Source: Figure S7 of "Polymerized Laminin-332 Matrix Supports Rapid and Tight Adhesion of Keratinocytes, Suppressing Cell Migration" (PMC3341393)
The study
Lm332 is a basement membrane protein linked both to stable anchoring of skin cells and to cell motility. The authors compare the matrix that cells deposit on culture plates with purified recombinant Lm332 coated on plates, testing adhesion, shape and migration of normal human epidermal keratinocytes (NHK, from neonatal foreskin).

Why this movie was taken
It is the purified-protein condition of the migration assay; a companion movie shows cell-deposited matrix. NHK cells (2.5×10⁴ per well, 24-well plate, KGM medium) were plated on plastic coated with 1.0 µg/ml purified Lm332 and blocked with albumin. After 1.5 h at 37 °C, they were filmed by time-lapse video for 5.5 h. Single panel, transmitted light (it looks like phase contrast), no fluorescent marker. Frame interval and scale are not given; no clock or scale bar is visible in the first and last frames. The paper does not identify the lines and dark specks in the background.

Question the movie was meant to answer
How do individual keratinocytes behave on coated purified Lm332; do they change position or shape over the recording, and if so, how?

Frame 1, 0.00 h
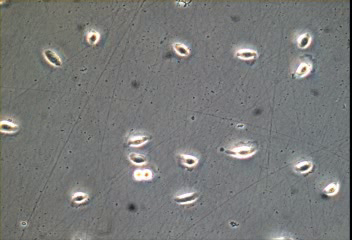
These human keratinocytes are sitting on a single adhesive protein, purified laminin-332, with albumin blocking the bare plastic so that adhesion should depend mostly on the laminin. In other work, keratinocytes bind laminin-332 through two kinds of contact: integrin α3β1 in focal adhesions linked to actin, which support spreading and crawling, and α6β4 in hemidesmosomes linked to keratin, which anchor the cell (PMC3914815). Migration depends on the balance: Rac-driven actin pushes a lamella forward, new adhesions grip, and myosin pulls the body along. The movie asks whether the purified protein, without the rest of the cell-deposited matrix, lets cells crawl or holds them in place.

About 1.5 h after plating, most cells have attached and begun to spread. Their bodies are oval or spindle-shaped with a dark centre, no longer spheres, and several show a thin, faint fringe along one long side, probably a lamella, which would mean they are already polarized. The long axes point in various directions, and most cells stand apart, so contact should constrain them little. One very bright, round pair remains unspread; freshly divided daughters in the companion movie look just like it, so a recent division is likely, though two poorly attached cells are possible. A single frame cannot show whether any cell is moving. The scratches in the plastic will serve as landmarks; the large blurred dark spots belong to the optics, and some small particles may be loose.

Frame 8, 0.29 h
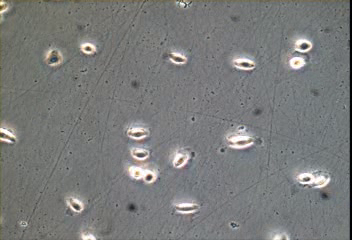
Purified laminin-332 lets these keratinocytes crawl. Within about 17 minutes, many move roughly one body width past the fixed scratches. Neighbours go in different, even opposite directions, so this is active migration and not drift. Several travel broadside, across their long axis: the large cell and the upper cell of the central column advance toward the side bearing the thin fringe, supporting its reading as a lamella. Actin is probably pushing a broad front there while myosin pulls the body after it, with α3β1 a likely grip on the laminin.

Polarity is not fixed. One central cell swings its axis and protrusion round, and the upper-left cell loses its spindle shape with little displacement. Near the upper right, an elongated cell abruptly becomes bright and round, probably by retracting its ends; entry into mitosis is possible. Two cells on the lower right converge and touch. The round pair shifts, and one member darkens centrally, suggesting it is beginning to spread.

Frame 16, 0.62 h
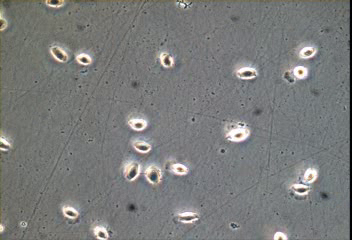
Crawling persists on purified laminin-332, and polarity keeps being rebuilt. The large cell and the upper column cells continue broadside toward their fringed side, while the elongated upper and lower cells move the opposite way. The large cell and the topmost column cell then shorten into compact ovals, probably because myosin pulls in their lateral ends faster than adhesions hold them.

The bright round cell at upper right extends a ruffled lamella, first beneath it and then swinging to one side, as it moves away from its neighbour. This makes the mitosis suggested earlier unlikely: a rounded body can coexist with active protrusion. The central cell turns again and ends with its fringe on a different side, while the upper-left cell regains a spindle shape.

The former round pair darken, flatten and part, so both have now spread on the laminin; their origin stays unresolved. The lower-right pair slide around each other, remaining close, so contact has not stopped them.

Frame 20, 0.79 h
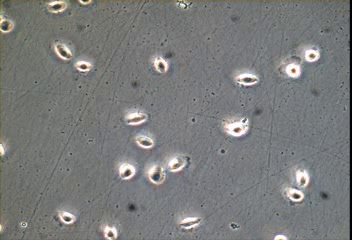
Some keratinocytes are steering by moving the active front around their perimeter while the body stays nearly in place. The central cell's dark, ruffled lamella passes from one end, across the top, to the opposite end in about ten minutes, and the body turns to follow. The bright round cell at upper right does the same more slowly as it edges away from its neighbour. Because each front passes through intermediate positions, the zone of actin assembly, probably Rac-driven, appears to travel along the cell edge; collapse and regrowth elsewhere is a less likely explanation.

Other cells hold a stable front. The large cell and the second column cell keep advancing in one direction, and the elongated upper and lower cells in the other, all broadside. The topmost column cell lengthens again, so its shortening was reversible.

The former round pair moves farther apart. The lower-right pair shifts together while staying close, and the round cell's upper neighbour shortens and rounds up.

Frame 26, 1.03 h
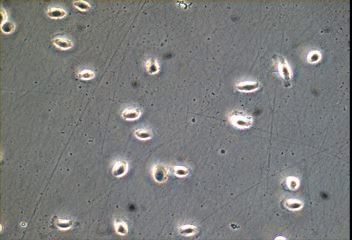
Changing the active front now changes body shape as well. The bright round cell at upper right carries its ruffled lamella down the side facing away from its neighbour, the reverse of its earlier sense, and within about ten minutes it stretches into a spindle that crawls broadside. A broad actin front probably sets the long axis by pulling the body out across the direction of travel. The central cell, now the small cell beside the large dark-bodied one, does the opposite. It rounds up as its ruffle travels on from its end to its underside by 0.91 h, so the front has circled the body in roughly half an hour (it lay underneath at 0.50 h too). Waves of protrusion running round the edge are known from other spreading cells (PMC3914813). Protrusions then show on both flanks, so its polarity is unsettled.

The topmost column cell holds its long spindle, then shortens between consecutive frames. That abruptness fits lateral adhesions letting go under myosin tension, as proposed earlier.

The lower-right pair separates and the upper-left neighbours move apart, so these encounters were transient. The elongated upper and lower cells keep their opposite course.

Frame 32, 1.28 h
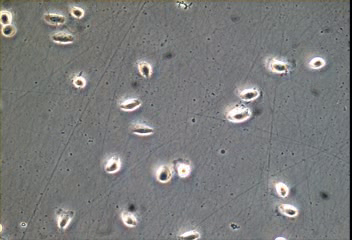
Front position and cell length keep changing together in these keratinocytes, while travel on purified laminin-332 continues. The upper-right spindle crawling broadside collapses within about five minutes: it rounds up with its lamella still out to one side, then re-elongates on a new axis with ruffles on both sides. Its reshaping was therefore transient. The small cell beside the dark-bodied one protrudes at both ends, swings through roughly a right angle, then rounds up behind a ruffle on its upper side.

The lower-left cell resolves a similar conflict. It starts with protrusions at both ends, shortens, then forms a lobed front over a tapered rear. Probably one actin front outcompeted the others while myosin drew in the remainder.

Both column cells lengthen as they advance, so shortening again proves reversible. The large cell and the elongated upper cell converge until their edges nearly meet, with no recoil yet. The upper cell was already shortening beforehand, so contact is an unlikely cause. The lower-right pair now travels in parallel.

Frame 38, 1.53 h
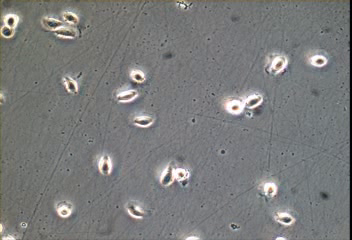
Contact does not halt these keratinocytes on purified laminin-332. The large cell and elongated upper cell, whose edges had nearly met, touch and slide past each other, ending side by side. The large cell shortens into a bright, round body only late in the encounter. Contact may have weakened its lateral grip, but isolated cells shorten too, so the cause is open.

The lower-left cell completes its polarity switch: its tapered rear is drawn in within about five minutes, probably by myosin, and it moves on behind its ruffled front. The small cell beside the dark-bodied one transfers its ruffle from top to underside. A dark lobe appears below at 1.36 h while the upper ruffle is still present, and the upper one is gone by 1.49 h, so here a second site starts before the first collapses; the new lobe then shifts outward. Its dark-bodied neighbour, now touching it, becomes teardrop-shaped.

Three upper-left cells converge into a cluster, while the lower-right pair diverges. The two column cells still advance broadside as the isolated cell above them, which began alone near the top of the field, comes toward them.

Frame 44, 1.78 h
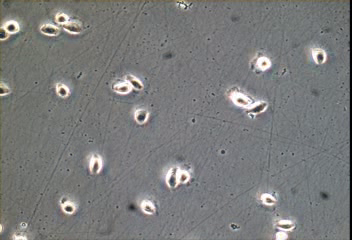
Meetings on purified laminin-332 still produce no obvious recoil. The cell from above meets the upper column cell head-on at about 1.65 h, then lengthens along its flank while the column cell shortens and shows ruffles on the side away from it. That could be contact redirecting its front. The lower column cell, however, also collapses from spindle to compact body after 1.70 h while touching nothing, so shortening does not require contact; myosin outpulling lateral adhesions remains the likelier cause.

The large cell's rounding also reverses. Its ruffle shifts from near its neighbour to the opposite side, and the body then stretches that way while the two still touch. Protrusion leading shape again suggests actin sets the axis. The small cell's lower lobe gives way to ruffling along its whole outer flank by 1.65 h, which then splits toward both ends of that flank by 1.78 h. Its active zone therefore spreads and divides instead of simply travelling round.

The three upper-left cells rearrange but stay together. The vertical spindle below the column keeps crawling broadside, and the lower-right pair again moves in parallel.

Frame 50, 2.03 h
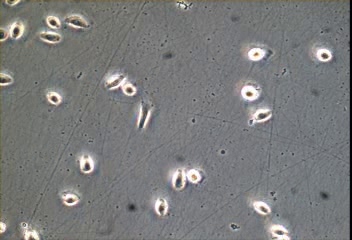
Competing fronts now stretch one keratinocyte on purified laminin-332 instead of carrying it along. The lower column cell, compact at first, extends from opposite ends into a long, thin strap with fanned tips, nearly perpendicular to its earlier axis, yet its centre barely moves. Probably two actin fronts pull against each other through gripping adhesions, with neither yet winning. The small cell beside the dark-bodied one shows the weaker version: it ruffles at both ends and elongates, then rounds up behind an outer ruffle as its neighbour follows.

Some contacts dissolve. The large cell rounds up again, its ruffle moving to the upper side, and parts from the elongated upper cell. One of the three upper-left cells leaves while the other two stay side by side, so the cluster did not become a stable colony. The upper column cell and the cell from above slide past each other without parting: the column cell now lengthens behind its ruffle, and the other, rounded, lies behind it.

At upper right, the ruffle passes from one flank over the top to the other, again favouring travel along the edge. The lower-left cell broadens behind its ruffled front and crawls broadside.

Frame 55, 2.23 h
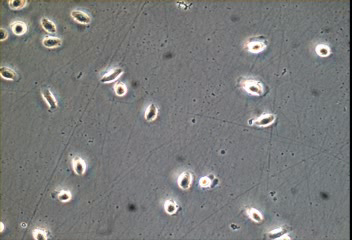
The stretched lower column cell ends its tug-of-war by giving way. Its long strap persists to about 2.07 h, shortens abruptly by 2.11 h and is a compact oval by 2.15 h; the cell then starts to move off at right angles to the strap. Probably the adhesions at its ends released under myosin tension, so purified laminin-332 gripped firmly enough to let opposing fronts stretch the cell, but not permanently.

The small cell beside the dark-bodied one moves away from it, extending dark lobes that shift around its lower flank to its outer side. These may be thick ruffles, although their rounded outlines make pressure-driven blebs possible. The dark-bodied neighbour moves the same way more slowly, so a gap opens.

The large and elongated upper cells continue apart. The latter's body advances while a small knob trails behind it on a lengthening tail. The knob is a particle, not part of this cell: it lay free on the plastic at the start, was carried about a body length on the large cell's front, was left between the two cells near 1.5 h, and then stuck to this one. The lower-left cell's ruffle moves from its top to one flank, and the body compacts and turns that way.

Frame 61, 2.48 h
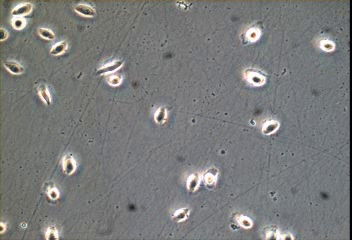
The large cell resolves competing fronts without becoming a long strap. It ruffles along its upper side and at the opposite end until about 2.36 h, then loses the end protrusion by 2.40 h, shortens and advances behind the upper ruffle. Probably the broader actin front prevails while myosin draws the other end in.

The elongated upper cell detaches from its particle by about 2.36 h. The particle stays on the plastic as the tail is drawn in and the body moves on, so the cell's hold on it gave way before its traction on the laminin did.

The small cell's dark lobes swing from its outer side to the top and give way to a thin skirt around most of the body, favouring ruffles over blebs. Its advancing dark-bodied neighbour closes the gap and they touch again.

The upper column cell and the cell that met it from above now move the same way while touching, the first lengthening broadside and the other rounded behind it. The follower has thus reversed its original course. Contact is therefore compatible with shared travel, although two cells cannot show true coordination.

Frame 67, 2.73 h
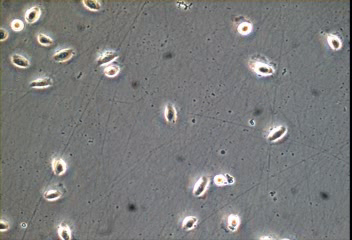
Repolarization on purified laminin-332 can pass through a brief collapse. The spindle at the left, below the spread upper-left cells, shortens to a compact body within about three minutes, keeps a ruffle on its upper side, then stretches almost perpendicular to its old axis and advances broadside. Probably myosin pulls in the released ends and a new broad actin front sets the next axis. The upper-right cell does the reverse, stretching behind its ruffle, then rounding up between consecutive frames while the ruffle persists.

The small cell beside the dark-bodied one transfers protrusion from its top to its outer flank. Both sites are active near 2.61 h before the top withdraws. Its new lobes are dark and knobby, so blebbing is possible again. A lower-right cell crawls onto a dark clump on the plastic, which sits on the cell by 2.61 h.

The column pair still travels together in contact, although the leading cell shortens. At upper left, a cell that crawled in from the field edge until about 2.0 h has rounded up over the last half hour and now barely moves, with no clear front; it may be preparing to divide or losing its spread contact.

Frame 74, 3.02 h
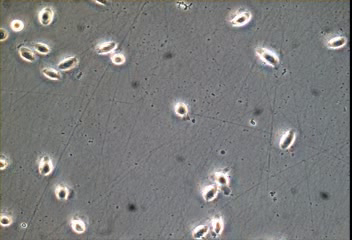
Repolarization through a collapse proves to be a repeated route on purified laminin-332. The left spindle crawling broadside keeps its length to 2.81 h and is compact by 2.89 h with a ruffle on its upper side. It stretches again by 3.02 h on a differently tilted axis. The far-right cell rounds, then lengthens almost perpendicular to its former axis with little displacement. Probably myosin draws in the released ends and renewed actin protrusion sets the next axis.

The left spindle's travel brings it against a neighbour, and beside them two other upper-left cells also meet. The two lowest right-hand cells converge too; one of them drags the dark clump it picked up off its old place on the plastic, so its hold on the particle and its traction exceed the clump's attachment. The column pair advances in contact, the follower still round, so long spindle shape is not required for travel.

The small cell's dark lobes spread to several sides while its dark-bodied neighbour touches it, and it makes little progress. Competing protrusions may cancel out; ruffles and blebs remain indistinguishable. The round upper-left cell stays put without dividing; since it crawled normally before, poor attachment from the outset is unlikely.

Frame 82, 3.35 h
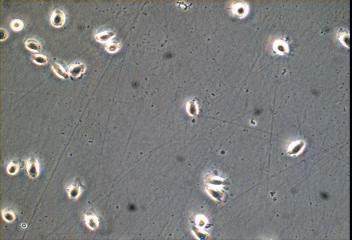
Keratinocytes on purified laminin-332 keep meeting, and contacts now align or reshape some without stopping them. The two upper-left pairs touch, one end to end and the other at an angle, then move into a loose chain. The small and dark-bodied cells become two parallel, elongated bodies pressed side by side, with ruffles mostly on their outer margins. Contact probably suppresses protrusion along the shared edge, although the small cell's lobes were already shifting. Strong cadherin junctions seem unlikely: commercial keratinocyte media are formulated with less than 0.1 mM calcium (PMC4395222), though this medium's level is not given, and the earlier cluster dissolved. The lowest right-hand pair slide around each other while touching.

Isolated cells still reshape. Both cells at upper right round up, starting by 3.14 h; the lower one ends with ruffles on several sides, consistent with myosin pulling in its ends while actin protrusion continues. Conversely, the former strap cell, now crossing the middle of the field, elongates and crawls broadside. The column follower flattens beside its leader as both advance, still in contact after more than an hour and a half. The round upper-left cell still neither moves nor divides.

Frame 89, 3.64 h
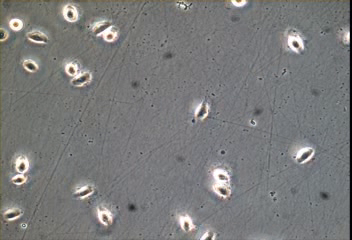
Contacts on purified laminin-332 keep dissolving or rearranging, so the chain and the parallel alignment of the last interval were both transient. One upper-left pair splits, its members moving opposite ways; the other still touches, but one member rounds up. The small and dark-bodied cells lose their parallel shape by about 3.56 h and become compact bodies that still touch. The lowest right-hand pair parts. At lower left, two cells meet by 3.39 h, then pivot around each other while the larger one ruffles at its upper side. Probably grip on the laminin and internal polarity outweigh any weak cell–cell adhesion.

Nearby, an isolated cell that has stayed compact since about 3.0 h keeps shifting its ruffle, from its upper side at 3.35 h to its lower flank by 3.47 h, then ruffles on opposite sides and elongates by 3.60 h. A rounded body thus keeps protruding for half an hour before one axis wins. The column pair is the exception, advancing together with an elongated leader and a round follower. The round upper-left cell stays put, undivided.

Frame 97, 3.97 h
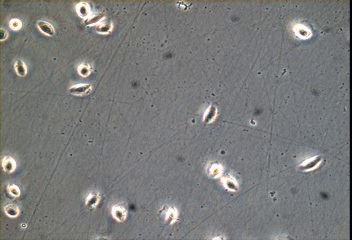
One contact lasts while others break. The column pair, touching since about 1.65 h, still crawls as leader and follower, and a third upper-left cell meets the leader by 3.89 h, making a chain of three. Shared heading or weak adhesion could hold the pair; the movie cannot separate them. By contrast, the other upper-left pair comes apart: the member that rounded up separates from its lengthening partner, and a gap opens by about 3.93 h. The lower-left pivoting pair also parts, by about 3.80 h, each member then becoming compact. The small and dark-bodied cells pivot and draw apart, barely touching.

A nearby lower-left spindle repeats collapse without contact: it is round by 3.76 h, pushes out several small protrusions by 3.85 h, then elongates on a steeper axis by 3.93 h. Probably several actin fronts compete before one sets the axis.

The former strap cell, mid-field, withdraws its tapered end by 3.76 h and re-lengthens while advancing broadside. A bottom cell crawls behind a ruffled front with spiky projections at its rear; they travel with it and sit where its picked-up clump was riding, so the clump is likelier than retraction fibres. The round upper-left cell remains immobile.

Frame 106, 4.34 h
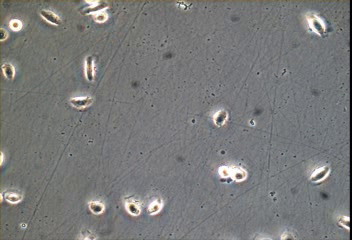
Rounding on purified laminin-332 proves reversible for the cell that has just left its upper-left partner. It pulls out into a long spindle between 4.05 and 4.14 h, nearly perpendicular to that partner's axis, and edges away broadside while the partner keeps its own course. Probably a broad actin front now sets a new axis; the round body was not a failing cell. The column pair, meanwhile, still advances in contact, its leader stretching into a long spindle by 4.26 h with the round follower against its rear.

The upper-right cell likewise stretches from its compact form by 4.22 h, with ruffles on opposing flanks. The mid-field cell does the reverse, shortening gradually as it advances, so shortening need not be an abrupt release of adhesions.

The small cell closes on its dark-bodied neighbour again; its dark lobe lies on top at 4.14–4.22 h, is lost by 4.30 h and reappears underneath, fitting collapse and regrowth. Two bottom cells approach each other, the right-hand one behind a ruffle that arcs over its advancing side; the clump it carries is hard to tell from ruffles here. The round upper-left cell stays immobile.

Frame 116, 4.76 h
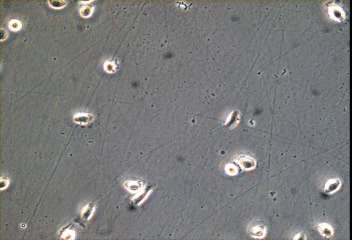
Spindle collapse on purified laminin-332 again leaves protrusion running. The spindle that had left its upper-left partner crawls broadside to about 4.47 h, shortens by 4.55 h and is round by 4.63 h, yet ruffles persist on its advancing side. Probably myosin draws in the released ends while actin assembly continues at the front. Its former partner shortens and re-lengthens without changing course, so a length cycle need not reset direction. The mid-field cell likewise ruffles on one flank and stretches into a spindle moving that way.

The column pair reaches the top of the field still touching, about three hours after it met, although its leader and follower have both lengthened and rounded meanwhile. Contact can therefore outlast many shape changes.

The small cell's dark lobe passes from its underside, around its outer side, over the top and toward its dark-bodied neighbour. This contrasts with the earlier loss and reappearance, and favours protrusive activity travelling along the edge, though a series of blebs remains possible.

The two approaching bottom cells touch by about 4.47 h and keep moving together; one then becomes a thin spindle along the other's flank, so contact may have reshaped it. The round upper-left cell stays put.

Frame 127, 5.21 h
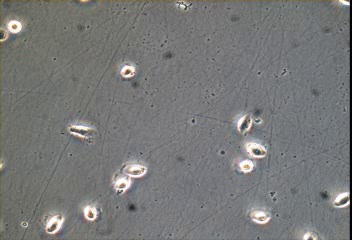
Keratinocytes on purified laminin-332 are still crawling and reshaping almost seven hours after plating, with no sign of settling into stable anchorage. The left cell that rounded up in the last interval moves nearly a body length toward its ruffled side while staying compact, so its rounding did not stall it. The cell below it, its former partner, keeps its course but stretches into a strap by 5.13 h, again lengthening broadside behind a ruffled edge. The column follower crawls out of the field after its leader.

The small cell's dark lobe shifts from its neighbour-facing side to its underside by 5.13 h and its outer side by 5.21 h, as the two cells part. Protrusive activity probably moves along the edge, though blebbing remains possible.

The bottom pair's thin spindle shortens abruptly by 4.92 h, yet the two still travel together, so contact did not fix its shape. The lower-left pair separates. Above the small cell, the mid-field spindle advancing broadside reaches the particle that the upper cell dropped near 2.4 h, and from about 5.1 h turns and shoves it along. The particle had lain still for more than two hours, so the cell's advancing edge supplies the force. The round upper-left cell remains immobile.

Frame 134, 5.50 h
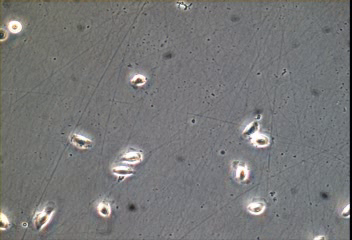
Purified laminin-332 still supports crawling and reshaping seven hours after plating: most of these keratinocytes never settle, so the coating provides usable grip without lasting anchorage. The strap-shaped left cell collapses between 5.21 and 5.25 h, keeps its course, then lengthens on a tilted axis by 5.46 h, probably through lateral release under myosin tension and renewed actin protrusion. The compact cell above it, formerly its partner, advances about half a body length.

The travelling bottom pair moves on together, about an hour after it met; the rear cell stretches into a spindle parallel to its partner by 5.38 h. The dark, jagged tuft at its rear is carried along and is probably the clump it collected from the plastic near 2.6 h, not retraction fibres anchored to the laminin.

The dark-bodied cell leaves the small one and meets the spindle above. That spindle keeps shoving the small particle, which ends about a third of a cell length from where it lay, and then slides past it. The round upper-left cell has stayed rounded and undivided for about 2.7 h; a cell in the companion movie rounded and divided within about 0.8 h, so a normal mitosis is unlikely. Integrin and Rac roles remain inferred, untested here.

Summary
Keratinocytes crawl when protrusion, adhesion and body retraction work together. From other work, integrin α3β1 on laminin-332 sits in actin-linked focal adhesions, while α6β4 builds stable anchorage (PMC3914815). This movie shows no molecules, so roles for integrins, Rac, actin and myosin are inferred.

At 0.00 h, about 1.5 h after plating, most cells had attached and begun to spread, and by 0.29 h many were moving in different directions. They often travelled broadside behind a thin or ruffled edge. In some cells the front circled the body, once in about half an hour (0.29–0.91 h), and spindles repeatedly collapsed and lengthened again, often on a new axis (1.28, 2.73, 3.02 h). One cell stretched into a strap at 2.03 h, then gave way by 2.15 h, probably as its end adhesions released under myosin tension, and crawled off at right angles. Cells met, slid past each other and usually parted, but one pair stayed in contact from about 1.65 h until it left the field near 4.8 h, and a second from about 4.47 h to the end. Cells also picked up, carried and pushed small particles. Most cells still in view were active at 5.50 h. One upper-left cell crawled in until about 2.0 h, then rounded up and stayed immobile and undivided.

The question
Individual keratinocytes on coated purified Lm332 change both position and shape, and the movie answers this clearly. Against the fixed scratches, the frames at 0.00, 1.28, 2.48, 3.64 and 5.50 h show a rearranged population; opposite headings by 0.29 h argue against drift. Net movement is typically a little over one cell length per hour. The same tracking in the companion movie on cell-deposited matrix gives roughly a quarter of that, so the cells are much more mobile on the purified protein, although the two fields differ in crowding and cell contrast. Cells switch between spindle, oval and round forms, with 2.03–2.23 h and 4.05–4.63 h showing this best; rounding is often reversible and can accompany travel. The exception is the rounded upper-left cell (2.73–5.50 h), with a second still cell beside it at the field edge.

The movie gives no speeds in micrometres, because no scale is known, and does not prove that the motility depends on Lm332, since no albumin-only or integrin-blocked control is shown.

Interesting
1. Broadside crawling accompanies repeated lengthening and collapse. Broad actin fronts may stretch cells sideways until myosin breaks lateral adhesions. I am sure of the behaviour and moderately sure of the mechanism. Image actin and paxillin, vary Lm332 density, and inhibit myosin with a non-phototoxic blebbistatin derivative.

2. Protrusion can travel around the cell edge (0.29–0.91, 2.03, 4.76 h), suggesting an excitable wave of actin assembly, Rac or PI3K activity that steers the cell; such waves round the edge are known from other spreading cells (PMC3914813). I am sure of travel in some cells, but other switches show two sites active at once or collapse and regrowth (1.36, 2.61, 4.30 h), and dark lobes could be blebs. Use a Rac biosensor with edge kymographs, and actin and membrane markers with Arp2/3 inhibition to separate ruffles from blebs.

3. Contacts rarely cause obvious recoil and most are brief, yet one pair travelled in contact for about three hours. Weak cadherin adhesion in low-calcium medium could explain the parting: commercial keratinocyte media are formulated below 0.1 mM calcium (PMC4395222), but this medium's level is not given, and the lasting pair shows that some cells hold on or simply share a heading. Confidence is low to moderate. Raise calcium with and without E-cadherin blockade, measuring contact duration and heading changes against isolated cells.

